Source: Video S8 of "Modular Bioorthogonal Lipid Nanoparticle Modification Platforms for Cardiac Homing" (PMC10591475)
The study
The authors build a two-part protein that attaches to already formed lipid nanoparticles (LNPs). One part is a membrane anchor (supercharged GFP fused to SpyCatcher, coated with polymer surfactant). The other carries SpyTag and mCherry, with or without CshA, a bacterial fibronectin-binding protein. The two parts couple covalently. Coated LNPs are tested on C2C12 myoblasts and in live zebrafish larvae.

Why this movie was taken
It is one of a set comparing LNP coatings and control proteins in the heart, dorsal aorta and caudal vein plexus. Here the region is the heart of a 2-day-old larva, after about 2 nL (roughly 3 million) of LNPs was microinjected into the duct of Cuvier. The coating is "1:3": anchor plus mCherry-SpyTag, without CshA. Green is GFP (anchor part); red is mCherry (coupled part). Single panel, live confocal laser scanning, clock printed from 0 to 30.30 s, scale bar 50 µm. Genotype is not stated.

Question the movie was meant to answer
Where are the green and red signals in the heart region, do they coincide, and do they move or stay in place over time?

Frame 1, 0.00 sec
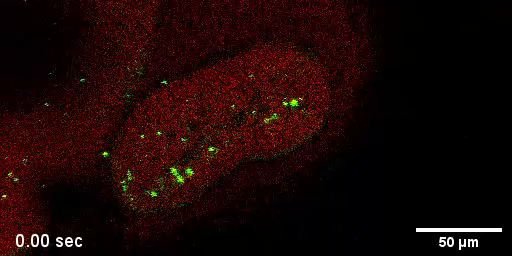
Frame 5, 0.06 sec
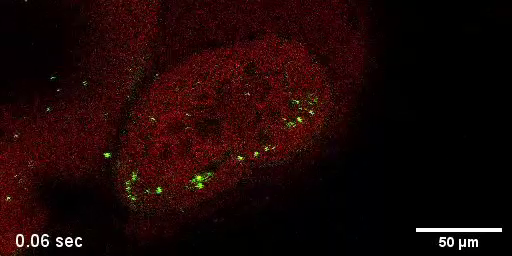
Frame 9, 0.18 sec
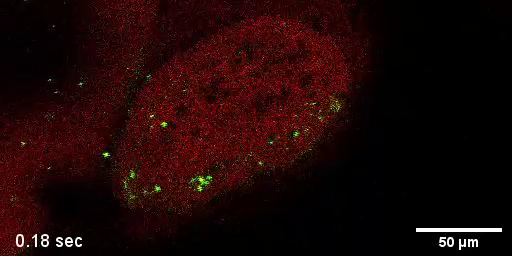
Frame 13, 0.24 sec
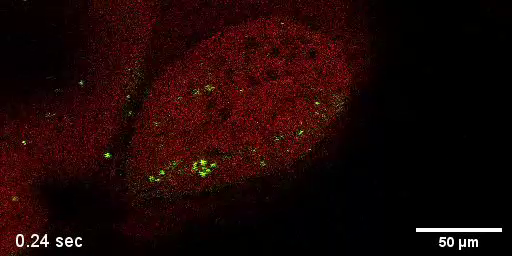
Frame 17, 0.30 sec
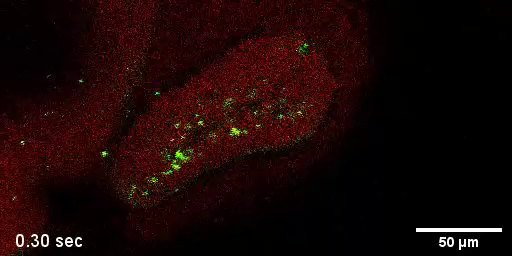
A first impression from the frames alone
GFP and mCherry-channel signals occupy different compartments. Seen: mCherry-channel signal is diffuse around dark blood cells and does not clearly concentrate at GFP clusters, while GFP has little comparable diffuse signal. Inference: the membrane anchor may stay on particles while much mCherry-SpyTag is free in plasma, because of excess uncoupled protein (if 1:3 is a mixing ratio), shedding or cleavage. Autofluorescence and display scaling could add haze. If confirmed, mCherry haze in this control set reports free protein and not LNP location.

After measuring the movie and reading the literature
Red label fills plasma; green marks particle clumps
In a fish heart injected with lipid nanoparticles carrying a two-part protein label, the green anchor part sits in bright clumps while the red part fills the blood plasma evenly, probably because much red protein was never joined to the anchor, although that cause was not tested directly.

No test of cause was possible: there is no uninjected larva, raw gain, injected-batch gel or diffusion measurement, and the anchor-only movie carries no usable red channel. What follows separates what is seen from what is inferred.

Seen: in the 1:3-LNP heart, mCherry signal fills plasma around dark blood cells while GFP sits in clusters. Away from clusters, red exceeds the label-free blue channel by 54 grey levels and green by 1.8. This small green excess is above the free-mCherry movie (-1.7), so plasma is not wholly free of green. 

Clusters look red in a single-channel view, but red exceeds blue leakage at only 31% of 2714 spot detections, close to 25% of 5103 in the green-only movie and far from 75% of 5211 in CshA-coated LNPs, where both colours line the heart. Evidence against a complete separation is that simulations with known red content allow roughly 0.05-0.2 of green as real red in the three 1:3-LNP movies, and pooled red slopes slightly exceed blue in the aorta and vein movies. Clusters are mCherry-poor, not mCherry-free.

The pattern is present in 3 of 3 1:3-LNP movies opened. Free mCherry-SpyTag gives haze alone in one movie.

Inferred: the haze is mainly uncoupled mCherry-SpyTag, about 70%. '1:3' names coupled proteins, not a mixing ratio, correcting one branch of the first reader's reasoning. The paper's gel shows unreacted mCherry-SpyTag at about 40-49% of lane signal, read by eye, and product near 20%, although the text says 60%. Coupled protein should carry both colours; S5 spots do, yet the haze is at least fifteen times redder than green (scaling unknown). Against it, washing and filtration are described for modified LNPs, though listed as 'if required', and cultured cells given 1:3-LNPs show some red dots. Shedding, cleavage, or dispersed coupled protein with dim GFP remain possible.

The authors already report little colocalisation and mainly GFP in this heart, attribute retention to unreacted anchor-only LNPs, and print the haze in Fig. 6b. In the passages read they do not attribute the haze. That free label spreads while bound label stays punctate is known (PMC3188558). 

What remains is a caution for the three 1:3-LNP movies counted: red haze should not by itself be read as LNP location. Similar haze in one 1:2-LNP movie makes a contribution of free CshA-mCherry to the heart signal possible, but untested.

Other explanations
1. Shedding or cleavage of coupled protein in vivo (about 10-12%): same picture expected; a 30 s clip shows no informative trend (red -12%, all green -11%). Not excluded.
2. Dispersed coupled 1:3, on single LNPs or soluble, with GFP dim or quenched by energy transfer to mCherry (about 12%): for, S8 G-B 1.8 versus -1.7 in S17; against, coupled 1:2 in S5 stays green. 1:3 itself was not measured separately.
3. Autofluorescence (about 5%): not testable with these movies (no uninjected larva; S11 lacks usable red). Against it, free protein 3 gives the same haze, brighter.
4. Codec leakage: explains most red at green spots, not the haze.
5. Strong cluster red hidden by haze or scaling: disfavoured; roughly 0.05-0.2 of green in the 1:3 movies against 0.69 in S5.

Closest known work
Nearest: PMC10591475 (source, opened): same images, low colocalisation and the unreacted-1 account. Left as new: the complementary reading that the haze is uncoupled 3, with a codec-controlled measurement.
PMC3188558 (passages opened): free dye in nanoparticle preparations is diffuse, bound dye punctate; gels reveal it. Same principle; small dye on polymer particles, cultured cells.
PMC10059031 (passages opened): label release misreports distribution in vivo; polymer particles.
PMC11936020 (passages opened): liposome labels separate, so two coincident labels are needed; lipid dyes, cultured cells.
In the search results I saw (titles and openings) only the source paper described SpyTag/SpyCatcher LNPs in zebrafish.

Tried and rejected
Raw red at spots as colocalisation: mostly leakage. Blue as an exact null: too generous in haze, so simulations were used. Light video encodes and JPEG gave blue leakage of about 0.08-0.18 in most cases, too low to match. R-G box correlation (0.35 in S8) dropped: S17, with no green label, gives 0.32. S11 as an autofluorescence control: rejected. Haze brightness as concentration: rejected, scaling unknown.

